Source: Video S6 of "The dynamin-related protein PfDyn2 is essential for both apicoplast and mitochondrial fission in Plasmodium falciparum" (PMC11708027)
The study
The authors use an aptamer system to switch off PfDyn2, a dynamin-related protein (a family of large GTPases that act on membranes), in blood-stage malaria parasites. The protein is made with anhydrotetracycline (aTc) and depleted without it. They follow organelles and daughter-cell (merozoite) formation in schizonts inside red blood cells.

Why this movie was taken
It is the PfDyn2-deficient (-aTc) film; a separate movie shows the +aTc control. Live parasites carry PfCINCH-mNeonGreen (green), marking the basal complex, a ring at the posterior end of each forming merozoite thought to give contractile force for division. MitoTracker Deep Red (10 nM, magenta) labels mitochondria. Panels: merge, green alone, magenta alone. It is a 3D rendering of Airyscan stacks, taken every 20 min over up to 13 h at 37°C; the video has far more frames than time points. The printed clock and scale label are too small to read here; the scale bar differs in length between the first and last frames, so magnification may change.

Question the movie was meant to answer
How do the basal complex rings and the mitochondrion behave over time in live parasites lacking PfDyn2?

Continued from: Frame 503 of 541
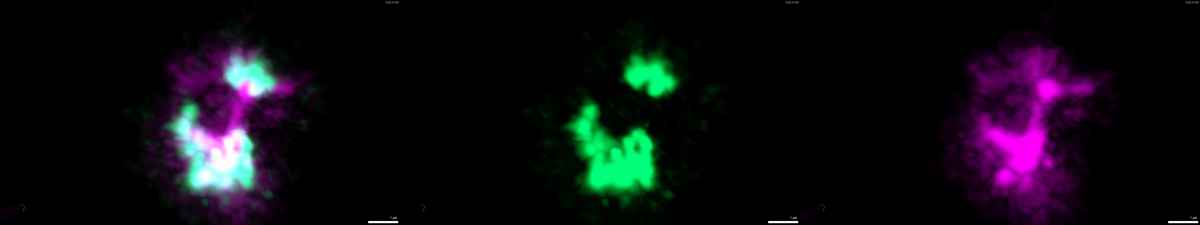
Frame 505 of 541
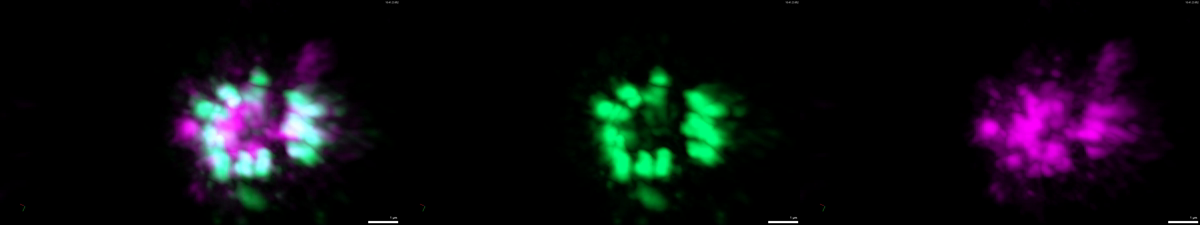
The schizont's packed clumps resolve into about a dozen separate basal complexes arranged around a central mitochondrial mass, all in a single step that is probably one 20-minute time point. PfCINCH now forms a rosette of short, mostly radial bars, several of them two-lobed. Such a fast change is more likely a turn of the schizont or loosening of its daughters than new assembly. Loosening could mean that the surrounding membranes have begun to give way, since the +aTc parasite makes a similar ring of compact basal complexes one time point before its daughters scatter; without a transmitted-light view this stays a guess. The bars look much narrower than the early rings, which strengthens the case for contraction, but without visible openings, edge-on viewing and stretch along the imaging axis keep closure unproven. The small ring in my last note was probably a gap between neighbouring complexes.

MitoTracker's strand gives way to a lumpy centre with arms meeting several bars, and a bright knob lies just outside the rosette. The knob could be mitochondrion that has reached past a basal complex into a daughter. Dim signal links most lumps, so fission is not shown. MitoTracker also looks joined in the +aTc rosette, so joined signal at this stage is not by itself a PfDyn2 defect.

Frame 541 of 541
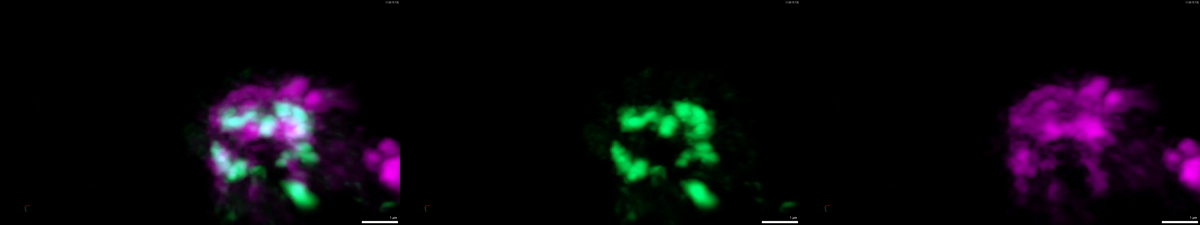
The schizont ends the film, at about 11 hours, with its daughters' basal complexes still grouped around a mitochondrion that shows no clear division into daughter-sized pieces. Much of the change here is the rendering being rotated to the opposite face: PfCINCH bars lengthen into parallel rods, then shorten into a broken loop. That elongation mostly reflects poor resolution along the imaging axis, so bar width, which I used last time to support contraction, is weak evidence for it. One abrupt step falls within the rotation, and is the last time point. Both markers become dimmer there and the array occupies less of the view, so part of the parasite may have faded, shrunk or left the imaged volume.

From the new side, MitoTracker forms a broad sheet under the upper PfCINCH arc, with arms along the flanks and bright lobes beyond it, while the middle is dim. The lobes could lie in daughters, though dim signal still joins them to the sheet. One PfCINCH bar lies apart from the loop, but the rest stay together. The separate bright mass at the edge lacks PfCINCH and is probably a neighbour's.

The +aTc parasite, in contrast, ends its film as scattered basal complexes, several beside a separate piece of mitochondrion. PfDyn2-depleted daughters thus assemble rings and branch the mitochondrion, but here neither fission, complete closure nor dispersal is seen. That difference fits a need for PfDyn2, though it compares one parasite with one.

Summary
A schizont forms many daughters in shared cytoplasm. Each basal complex leads a daughter's membrane scaffold rearward, then narrows to close it, while one branched mitochondrion must be cut and shared out. The film spans 36 time points about 19 minutes apart, roughly 11 hours. Over the first three and a half hours (frames 1–173), this PfDyn2-depleted parasite held many open PfCINCH rings, widening slightly to about 1.1 µm, as its mitochondrion changed from a thick crescent into loops and a branched mesh. At about four to six hours (frames 203–293), the rings gathered around a ring-free region crossed by mitochondrion, and some stayed clearly open. The array's projected area, allowing for magnification, fell from about 22 µm² near four hours to 13 µm² at 6.6 hours and 9 µm² by nine. From 6.6 to 9.8 hours (frames 323–459), basal complexes were packed into bright clumps, with mitochondrion between them and streaks of it radiating outward. Near 10.5 hours (frames 503–505), the clumps resolved into separate narrow bars around mitochondrial signal. The last frames rotate the view to the opposite face and include one final, dimmer time point. The daughters did not visibly disperse.

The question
Partly. PfDyn2-depleted basal complexes assemble as rings, widen and stay open for hours (frames 1–293), then crowd into compact structures (frames 353–505). Those are consistent with contraction, but overlap, saturation and axial stretch hide whether they close. The mitochondrion branches and repeatedly reorganises (frames 83–203), yet no stable, daughter-sized pieces separate. Bridges between groups of basal complexes at frames 391, 415 and 503 best support a still-shared organelle. The +aTc parasite also packs its rings into clumps, by about 7.2 hours of its film, but resolves into a rosette at 8.5 hours and scatters at 8.8, leaving separate mitochondrial pieces, several beside a basal complex. The depleted parasite compacts at a similar elapsed time but shows neither outcome more than four hours later. Failed or delayed mitochondrial fission and daughter separation are therefore likely consequences of PfDyn2 loss, though thin breaks could be missed and each condition is one parasite of uncertain starting stage.

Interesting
First, clumping alone is not the defect, since +aTc daughters clump too; what differs is how long the clumps last, over four hours against about one and a half. Uncut mitochondrion may tether daughters' posterior ends or obstruct closure. My confidence is moderate that the delay is real in this pair and low on its cause. Electron tomography could look for mitochondrion passing through rings, and severing it with a laser could test whether closure follows.

Second, PfCINCH brightens until it saturates (frames 173–391), while its total displayed signal does not rise in step. The same happens with aTc, so it probably reflects normal contraction and crowding concentrating the protein, not PfDyn2 loss; saturation keeps confidence moderate. Unsaturated intensity and diameter per ring would test it.

Third, the lack of dispersal need not mean that the red cell stays intact, because this film has no transmitted light. In the companion −aTc film with the mitochondrial marker Tom22, the host cell appears to rupture while merozoites stay clustered around one central mitochondrial mass; with aTc, Tom22 forms many separate pieces that scatter. The sudden opening at frame 505 could be similar, but that is a guess. MitoTracker persists to the end, though it can outlast membrane potential. Transmitted light with both markers and a membrane-rupture reporter would separate failed egress from failed separation.

